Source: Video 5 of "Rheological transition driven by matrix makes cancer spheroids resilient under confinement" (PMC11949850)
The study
The authors push clusters of ovarian cancer cells through a narrow PDMS microfluidic channel meant to mimic tight spaces in the peritoneal cavity, and compare the mechanical behaviour of two spheroid forms: "moruloids" (mulberry-like, no internal lumen) and "blastuloids" (smooth surface, with a lumen and an outer extracellular matrix coat).

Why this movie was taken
Most of the work uses the OVCAR-3 cell line; this movie tests spheroids from a patient with high-grade serous ovarian cancer, collected from ascites. It shows a moruloid; the companion Video 6 shows a patient blastuloid. Single panel, transmitted-light greyscale, no fluorescent marker described. The narrow straight passage between two tapering walls is the channel. Methods for these flow experiments: flow driven by pump withdrawal at 1,000 µl/h, high-speed camera at 1,000 frames per second, 1 pixel = 1 µm in the videos, channel mould about 75 µm thick. No clock is printed, and frames appear duplicated in the file, so real timing is uncertain.

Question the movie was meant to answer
How do the shape, cell arrangement and integrity of a patient moruloid behave before, during and after passage through the channel?

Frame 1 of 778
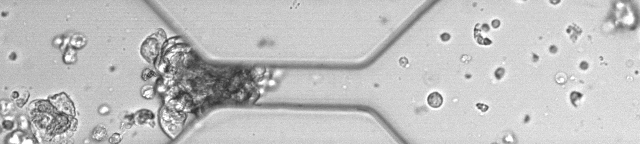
The moruloid is a solid cluster of high-grade serous ovarian cancer cells from a patient's ascites, with no lumen and no outer matrix coat, so its integrity should rest mainly on cell-cell junctions (cadherin-based in many such spheroids) and on each cell's actomyosin cortex. In the peritoneal cavity, clusters like this drift in fluid and may be forced into tight spaces. Here suction supplies the force, and the test is whether the cells deform, slide past one another or detach, and whether the cluster recovers its shape afterwards.

The movie opens with the moruloid already wedged in the constriction, so its relaxed shape is not seen. Its front fills the channel from wall to wall, roughly 40 µm, while its wider rear still spans the tapered mouth, giving a funnel-shaped body about 120-140 µm long. The packed core transmits little light, probably because many cells overlap and scatter it, and individual outlines are hard to follow there. At the rear, rounded cells and lobes bulge outward, still distinct and apparently less compressed, which fits the grape-like contour described for moruloids [PMC8358442]. A few small, bright, rounded bodies protrude at the leading edge; they could be loosely held cells or blebs. Single cells, small clusters and debris surround it, as expected of ascites, so loose cells downstream cannot yet be attributed to shedding from this moruloid.

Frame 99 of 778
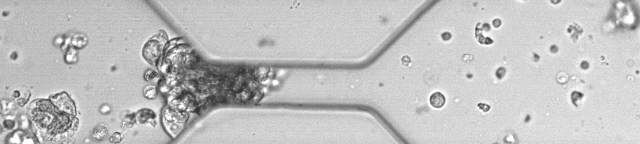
The moruloid is creeping into the channel as a coherent plug. Patches behind its front advance only about 3.5-4 µm, gradually and without a sudden slip, while the rear follows by about 2-2.5 µm and the lobe braced on one taper by little more than 1 µm. Neighbouring patches keep their order, so at this stage the cells seem to move together rather than exchange places, although overlap in the core could hide small rearrangements.

Suction is probably working against wall friction and the resistance of the wide rear, which must narrow before it can follow. The rounded rear lobes still span the mouth and keep their outlines, so most of the squeezing is yet to come. The bright bodies at the leading edge advance with the cluster and stay attached, and no cell visibly leaves, which suggests that cell-cell adhesion is holding under this load. Free cells downstream drift about 1-2.5 µm, so fluid is moving slowly; the plug may be limiting flow, but this interval cannot establish that.

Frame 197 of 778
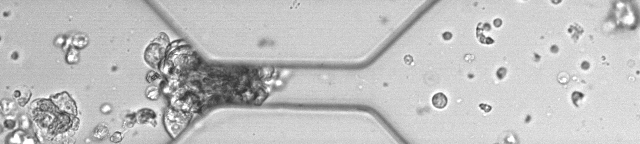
The moruloid continues its slow, coherent entry. Patches behind its front again advance about 3.5-4.5 µm, those at the mouth and rear about 2-3 µm, and the lobe braced on one taper less than 1 µm. The small difference hints that the body is lengthening along the channel as its wider rear is drawn in, but it is close to the measurement limit. Neighbouring patches keep their order, so cell-cell adhesion probably transmits the load through the cluster while individual cells deform slightly.

Movement is steady, without a slip, as expected if wall friction and viscous resistance of the tissue balance the suction. Downstream free cells drift only 1-2.5 µm, about 0.02 µm per frame, and those upstream still less. In the companion patient movie, where the channel is mostly open, free cells in the outlet move about 5 µm per frame, which supports the earlier idea that this moruloid blocks most of the flow, with pressure probably building across it. The bright leading bodies stay attached, and no cell visibly detaches.

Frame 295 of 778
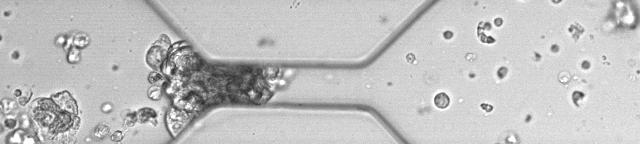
The moruloid is still being drawn in slowly, and the case that it lengthens as it enters is now stronger. Patches just behind its leading face advance about 4-4.5 µm, while the mouth and rear move only about 2-3 µm and the lobe braced on one taper about 1 µm, repeating the difference seen in the previous interval. This is what a soft, cohesive tissue should do in a narrowing passage: to keep its volume, material squeezed from the sides must extend along the channel.

The cells could accommodate this by each stretching slightly or by small slides between neighbours. Patches near the front keep their order, which favours shared deformation, though overlap in the core hides individual cell borders. The advance remains gradual, suggesting viscous-like yielding against wall friction. The rounded rear lobes keep their outlines and have barely begun to narrow. The bright leading bodies stay attached and no cell visibly detaches, so cell-cell adhesion still appears to be holding.

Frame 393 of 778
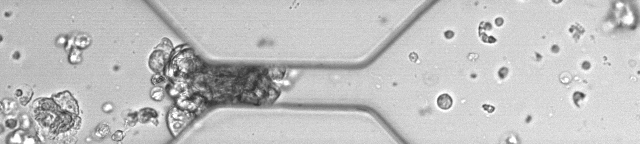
The moruloid is entering a little faster and lengthening more clearly. Patches behind its front advance about 6-7 µm, against 4-4.5 µm in the last interval, while most of the rear moves only 2-3 µm and the lobe braced on one taper about 1 µm. The body therefore gains about 4 µm along the channel, and its core looks streakier along that axis, as expected if cells or their borders are being drawn out by the squeeze. Yielding of the tissue, growing pressure or easing wall friction could each explain the faster entry.

Patches near the front keep their order, but the rounded bodies at the leading edge advance only about 5 µm, so the packed face closes on them slightly. This small mismatch points to local deformation or slight sliding at the front rather than perfectly rigid motion. Those bodies stay attached and no cell leaves, so adhesion still holds. Nearby downstream cells drift up to about 3 µm, in keeping with flow still being limited by the plug.

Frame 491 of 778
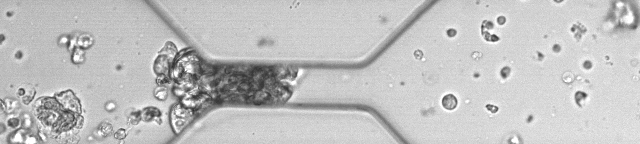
The moruloid is entering faster and stretching further. Its packed front advances about 11-12 µm, nearly twice the previous interval, with the quickest movement near the end. The rear lobes follow by only 3-5 µm, so the body lengthens by roughly 7-8 µm. Greater pressure, easing friction or yielding of the tissue could each explain this. The rear still spans the mouth, so it probably remains the main brake.

Cells are now changing their local arrangement as well as moving together. Textures in the lower core change shape, and one bright patch fades as its neighbours pass, suggesting small shears, rotations or shifts in depth, without proving that cells swap neighbours. The brightest bodies at the leading edge advance only about 7 µm, so the packed front is overtaking them, strengthening the earlier hint of sliding there. They remain attached and no cell visibly detaches, so adhesion still holds. Downstream cells drift up to about 6 µm, consistent with flow rising alongside the plug's speed.

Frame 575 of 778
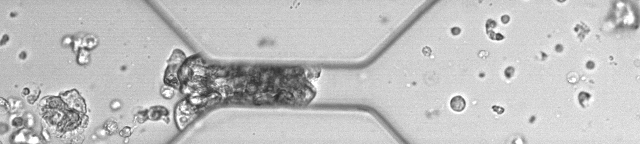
The moruloid is yielding further: its packed front advances about 22-24 µm, nearly twice the previous distance over fewer frames, and keeps accelerating without an abrupt slip. The rear now takes part unevenly. Cells on one side of the mouth move in by about 8-10 µm and look squeezed together, while the lobe on the opposite taper lags at about 5 µm, probably held by wall contact. The body therefore lengthens by about 13-18 µm, and less wide tissue remaining outside may be reducing the resistance to entry.

The core patches shift and reshape relative to one another, strengthening the case for local shear or small slides between cells, though overlap hides any neighbour exchange. At the leading edge, the packed front becomes more pointed and gains on the bright bodies beside the wall, which become a knobbly cap but stay attached. No cell visibly detaches, so adhesion tolerates this faster strain. Free cells downstream drift about 4-9 µm, consistent with flow rising as the plug speeds up.

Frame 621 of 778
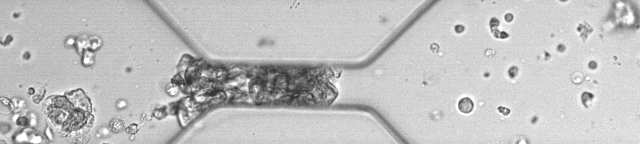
The moruloid is flowing in faster still, lengthening as it goes. Its front advances about 22 µm, matching the last interval in roughly half the frames, without an abrupt jump. On one side of the mouth, the rear cells fold inward and move in by about 7-10 µm, while the lobe on the opposite taper gains only about 3-4 µm. That lobe is probably still held by the wall, so the tissue between shears and stretches.

The core now transmits more light, and curved cell outlines appear where it was uniformly dark. This suggests that cells are spreading along the channel with less overlap, although a focus change could contribute. Some outlines bend and shift past others, strengthening the case for local rearrangement.

The bright bodies at the front now keep pace with the packed cells, so the earlier sliding there has largely stopped. No cell visibly detaches. A pair of cells from upstream is drawn in by about 14 µm, far more than the lobe it approaches, and its leading cell reaches the edge of that lobe. Free cells downstream drift up to 8 µm, consistent with faster flow.

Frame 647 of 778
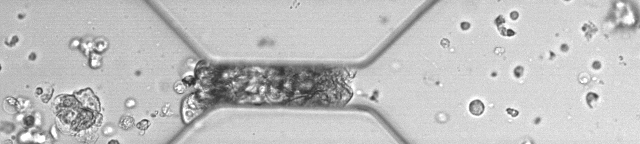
The moruloid is now being overtaken: fluid has begun to leak past it, carrying loose cells along its flank. The pair of cells from upstream passes over or under the lagging lobe and enters the channel, a dark shadow crossing the rear core faster than the cells there move. Blurring and darkening of core patches at the mouth are therefore largely this pair passing at another depth, not clear evidence of shear.

A small dark clump also runs along the body at about 4-5 µm per frame, against 0.6 for the front, and emerges ahead of it around frame 635, travelling roughly 22 µm farther by the end. It came from behind the leading face, so it was not shed there; it could have started upstream or on the flank. The large upstream cluster moves more than three times faster per frame than before, though the front speeds up only slightly, which also points to leakage.

The front advances about 15 µm. On the folding side, the outermost edge enters by about 15 µm but its neighbours by only 7-11 µm, and the opposite lobe gains 3-4 µm, so the body still lengthens. The lobe looks smoother and clearer around a round inclusion, perhaps a swollen cell or bleb. The main body stays continuous, so adhesion largely holds.

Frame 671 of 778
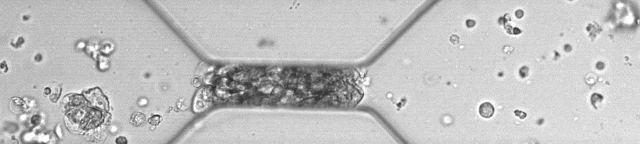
The moruloid has now drawn almost all of its rear into the channel. Its front advances about 11 µm, a little slower per frame than before, while a dark rear clump and its neighbours near the midline plunge in by about 20-25 µm. The body is therefore shortening there, reversing the earlier lengthening: rear cells are probably packing into the core or sliding over it at another depth, since material near the walls should be slowed by friction. The pair of cells that slipped past the lobe can no longer be told apart from the rear core.

The lagging lobe finally yields, gaining about 11 µm, mostly late, and its inclusion travels with it. It rounds up as its edge pulls away from the taper, so its attachment to the body has held through the shear. Elongated outlines appear beside it, suggesting cells drawn out along the channel.

Free cells upstream and downstream keep drifting by about 9-10 µm, nearly as far as the front, so fluid is probably still leaking past. The front reaches the exit and its bright bodies begin to protrude beyond it, still attached. The clump seen ahead earlier drifts about 26 µm farther away, but no new cells visibly detach.

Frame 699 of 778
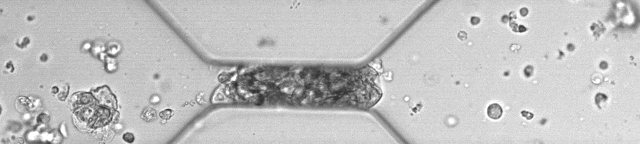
The moruloid is now sliding through the channel as a plug, and it seals the channel better than before. Its front and last rear lobe both advance about 18 µm at a fairly steady pace, so its end-to-end length stays near 170 µm. Inside, the rear is still packing forward: cells there gain 22-25 µm, about 5 µm more than the front, and slide ahead of the lobe beside the wall. Free cells upstream and downstream slow down although the plug speeds up, which suggests that the leak has narrowed as the rear fills the channel. Wall friction and viscous drag are probably the main remaining resistance. Patches and oblique streaks near the front keep their order, so the cells there travel with little visible rearrangement; a dark body that sharpens in the rear portion may be a cell shifting or coming into focus.

As confinement ends, the leading cells start to spread sideways. The bright bodies swing out along one exit taper, still attached, while the adjacent lobe stays pointed, so relaxation is only beginning. The clump ahead drifts only about 15 µm, probably because flow slows in the widening outlet. No new cell visibly detaches, so adhesion holds through exit so far.

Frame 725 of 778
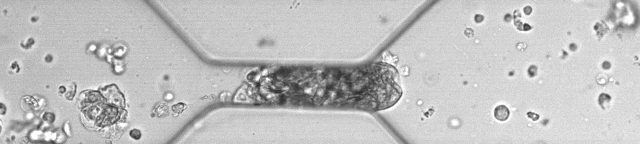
The moruloid is starting to emerge as one cohesive body, with its leading cells relaxing as the walls release them. Its front advances about 20 µm and its rear 22-24 µm, slightly faster per frame than before, so its length stays near 170 µm with a last little packing at the rear. With less tissue touching the walls, friction is probably falling.

The front rounds from a lopsided point into a dome: the lobe beside the bright bodies fills forward and the notch between it and the pointed lobe becomes shallower. The emerged part is only slightly wider than the channel. Elastic recoil of squeezed cells, cortical tension and cohesion could all drive this rounding, but the recovery is modest so far. Oblique streaks behind the front keep their order, arguing against large-scale cell mixing there.

The bright bodies are carried outward along the taper and remain attached. Small loose bodies follow the rear from upstream, so they need not be shed cells. No new cell visibly detaches.

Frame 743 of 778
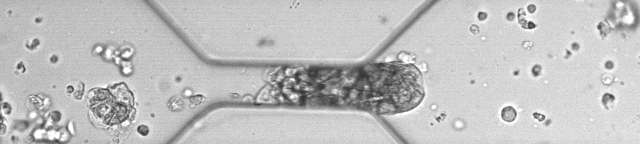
The moruloid is leaving the channel faster, still as one cohesive plug. Its front and its last rear lobe both advance about 22-23 µm in fewer frames than before, so its length barely changes, at close to 170 µm. Falling wall contact probably lets the same suction move it more quickly.

The freed cells form a blunter, more symmetrical dome, but the emerged part is only about 50 µm wide, against roughly 40 µm in the channel. It pulls away from one exit taper instead of spreading to fill the outlet, so cortical tension and cell-cell adhesion are probably holding its edge smooth while shape recovery stays slow or incomplete.

Just behind the dome, one oblique dark streak becomes a bright slit as it nears the exit. This may be a cleft between cells opening as compression eases, though a focus change is possible. The bright bodies advance only about 18 µm and slip back along the flank, probably dragged by slower fluid, yet stay attached. No cell visibly detaches.

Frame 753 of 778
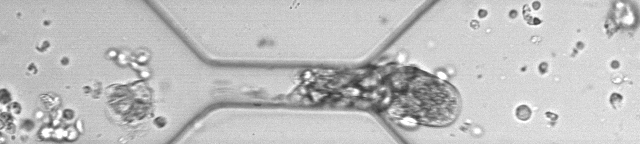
The moruloid is escaping rapidly as its grip on the channel fails. Its front advances about 37 µm and its last rear lobe about 31 µm, roughly three times the previous rate per frame, so the freed end pulls slightly ahead. Shrinking wall contact probably lowers friction while suction persists. Cells upstream and downstream also move about 12-18 µm, so flow is rising as the plug clears.

The freed cells spread from about 50 to 57 µm across and the dome swings toward one taper, leaving an angular shoulder opposite. Uneven wall release or off-centre flow could bend it there. Its smooth edge persists, consistent with cohesion and cortical tension. The parallel streaks inside the dome follow its motion and may be motion blur, so they are poor evidence for cell stretching. The earlier slit can no longer be followed, leaving the cleft idea unconfirmed; a bright oval body now swells into view on that flank, perhaps a rounded cell or bleb.

The leading bright bodies gain about 28-34 µm, slipping back a little along the dome, and another beside the exit gains only about 12 µm and may be loosening. The main mass stays intact.

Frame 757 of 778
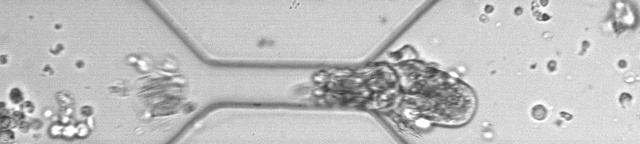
The moruloid is losing its grip on the channel, and it leaves more room for fluid to pass. Its front advances about 17 µm and its rear about 12 µm, while a cluster upstream moves about 33 µm and loose material inside the channel catches up with the rear. Suspended material outrunning the plug suggests that fluid again leaks around it, with wall friction still holding back its rear. Streaks in the upstream cluster are mostly motion blur.

A curved border becomes clear at the exit between the dome and a rounded lobe behind it. It advances only about 10 µm, so the dome is pulling slightly ahead. Cell groups squeezed together in the channel may be separating into lobes there, which revives the cleft idea without proving it.

On one flank, a small lobe folds outward and lags against the taper, about where the slowest bright body was, so it is probably that body coming into focus. Fine wisps trail along the other flank; both may be loosely held cells under shear. The bright oval body keeps pace with the dome, and the main mass stays continuous.

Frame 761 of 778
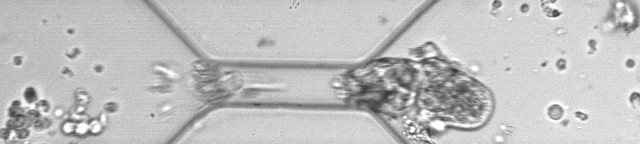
The moruloid is slipping out of the constriction and relaxing lobe by lobe. Its front advances about 16 µm and its rear about 19 µm, so the tail no longer lags. The tail narrows to a blunt point and leaves the walls, which probably removes most of the remaining friction. As it clears the exit, the middle lobe widens from roughly 43 to 57 µm, as expected if squeezed cells recoil sideways.

The border between this lobe and the dome brightens and ends in a notch, strengthening the cleft idea, yet it now keeps pace with the front. The dome is therefore no longer pulling ahead, and adhesion seems to hold across the boundary.

The outfolded lobe travels with the body. On the other flank, the wisps resolve into a granular patch that lags behind the front, advancing only about 10 µm, a stronger candidate for shed cells or debris.

The upstream cluster rushes about 55 µm into the channel mouth, with loose material streaking ahead, confirming that flow has largely reopened.

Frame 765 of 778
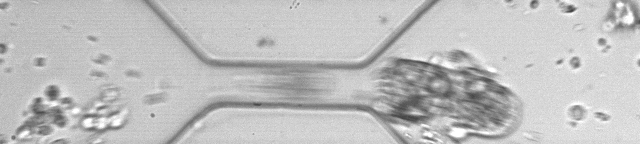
The moruloid has now cleared the straight channel, and its tail springs back quickly as the walls let go. Its rear advances about 42 µm against roughly 29 µm at the front, so the body shortens from about 165 to 150 µm while the blunt-pointed tail broadens to nearly 60 µm. Stored elastic strain in the squeezed cells, with cortical tension and cell-cell adhesion, could pull the tail in this fast; the reopened flow pushing from behind probably helps.

The middle lobe closes on the dome, since its round inclusion gains about 7 µm on the front. The border between them fades, but motion blur hides it and also makes the rear look frayed, so neither healing of the cleft nor cell loss can be inferred. The outfolded lobe travels with the body; the bright oval lags by about 8 µm and the granular patch slightly more, supporting loose attachment or shedding there. The main mass stays whole.

The upstream cluster streaks about 80 µm into the channel, showing flow still rising.

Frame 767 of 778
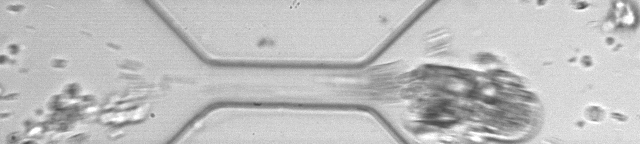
The moruloid is free of the channel and still rounding up. Its rear edge and nearby features advance about 28 µm, while the front and the inclusion in the middle lobe gain about 20 µm. The body therefore shortens to roughly 140 µm, mainly behind that inclusion, and the rear lobe broadens to nearly 70 µm. Elastic recoil and cortical tension probably contribute, but fluid jetting from the channel could also push the rear forward. Downstream free cells drift about 18 µm, nearly matching the front, so the moruloid is now carried with the outlet flow instead of restraining it.

The upstream cluster seen inside the channel reaches the tail as pale streaks. Much of the frayed look there is thus probably arriving material, not shed cells. The outfolded lobe keeps pace with the rear and remains close to the body. Another streaked body appears near the taper, but its origin is unclear. The main mass stays continuous; blur hides whether the cleft has closed.

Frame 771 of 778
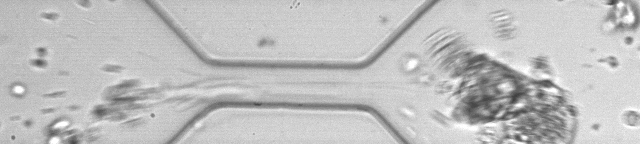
The moruloid, now carried by the outlet flow, swings and bends between its lobes instead of simply rounding up. Its front advances about 34 µm, close to a nearby free cell (about 36 µm), while the rear edge and the middle lobe's inclusion gain nearly 50 µm. The dome turns toward one side as the rear's opposite shoulder rises, so much of the apparent shortening is now rotation or folding rather than elastic recoil. Off-centre fluid jetting from the channel probably pushes the rear around.

The notch between the dark rear mass and the dome deepens, so the cleft persists as a possible hinge, yet the lobes stay joined, suggesting that adhesion holds across it. Inside the dome, streaks resolve into small rounded cell outlines, confirming that blur contributed to them.

The large upstream cluster, still streaked by its own speed, has run into the rear and lies against the raised shoulder, so it may help turn the body. Loose bodies trail behind; whether any were shed is unclear. The outfolded lobe advances about 50 µm to the notch, still close but perhaps only loosely attached. Further groups of cells from upstream now stream into the open channel.

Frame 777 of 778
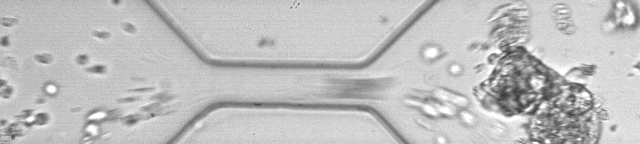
The moruloid leaves as one bent, lobed body, slowing as flow spreads in the outlet. Its front advances about 25 µm and the inclusion about 33 µm; larger early steps and unequal movement across the rear show that rotation continues but eases. Both main lobes remain broad and the bright cleft persists, while their junction stays continuous, suggesting that adhesion survived the squeeze. Rounding is incomplete when the movie ends, so elastic recovery and lasting rearrangement cannot be separated.

As blur falls, part of the frayed rear resolves into rounded cells or blebs attached to its rim, which earlier notes could not distinguish from arriving material. The upstream cluster stays at the raised shoulder, still streaked; whether it touches or sticks cannot be told. A thin strand seems to tether the outfolded lobe at the notch. Small separate bodies lie nearby, but their origin is uncertain, so minor shedding remains possible.

Another group of cells shoots from the channel mouth to its exit, and pale cells fan out ahead, confirming that the moruloid itself had been the plug.

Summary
A moruloid from a patient's ascites has no outer matrix coat, so cell-cell adhesion and each cell's actomyosin cortex probably hold it together. Here suction drives it through a channel about 40 µm wide. Real time is uncertain, so I give frames.

From frames 1 to 393 the cluster creeps in as a coherent plug, its wide rear braced on the mouth. From 393 to 647 entry accelerates, the front outruns the rear and core textures shear. Fluid then leaks past: by 647 a pair of upstream cells slips past the rear and a small clump overtakes the whole body. Once the last rear lobe enters, by 699, the leak narrows and the body slides at a steady length near 170 µm, against roughly 120-140 µm at the start. Its leading cells form a dome by 743.

Grip then fails. From 753 to 767 the moruloid speeds up, its tail leaves the walls and broadens, and its length falls to about 140 µm. Upstream cells rush in, confirming that it had plugged the flow: free cells in the outlet moved about 0.02 µm per frame at first, against about 5 in the mostly open channel of the companion patient movie. By 777 it bends in the outlet as a joined, lobed body, with an upstream cluster at its rear.

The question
The movie answers partly. Before full passage, the moruloid is a funnel with distinct rounded rear lobes (frame 1), but its relaxed shape is never seen. During passage it becomes a long cylinder (491-699). Neighbouring patches mostly keep their order early on; later shear and rear packing (647-699) suggest local rearrangement, but overlap hides neighbour exchange. Afterwards it broadens and shortens (753-767), then bends without returning to a round shape (771-777).

Integrity is the clearest result: the main mass stays continuous throughout. The clump ahead from 635 came from behind the leading face, so it was not shed there, though it could have left the flank. Minor shedding remains possible (the granular patch from 761), but loose ascites cells and blur leave its origin unresolved. Long-term recovery and viability are not tested.

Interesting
1. Entry accelerates after a long creep (393-647). Spheroids of other cells aspirated at constant pressure can settle to a steady creep [PMC10045894], so acceleration suggests changing load or resistance: the wide rear shrinks, pressure may rise, and the tissue may yield as cells slide. The acceleration is certain; its cause is not. Measuring pressure while tracking labelled nuclei, with and without myosin inhibition, would help separate these.

2. A cleft appears between dome and middle lobe at the exit (757-761) and seems to act as a hinge by 771-777. Confinement may open a weak adhesive boundary, or reveal a join between clusters that had already merged, since moruloids of ovarian cancer lines coalesce in suspension [PMC8358442]. I am moderately sure of the cleft, and unsure of its origin. Imaging E-cadherin and membranes in 3D before and after passage would test this.

3. The tail draws in quickly (761-767), whereas the dome widened only modestly at first (725-743). Stored elastic strain may differ between regions, but the jet from the reopened channel could also push the tail. My confidence in regional mechanics is low. Stopping flow at exit and following recoil for minutes would separate elastic recovery from fluid push.

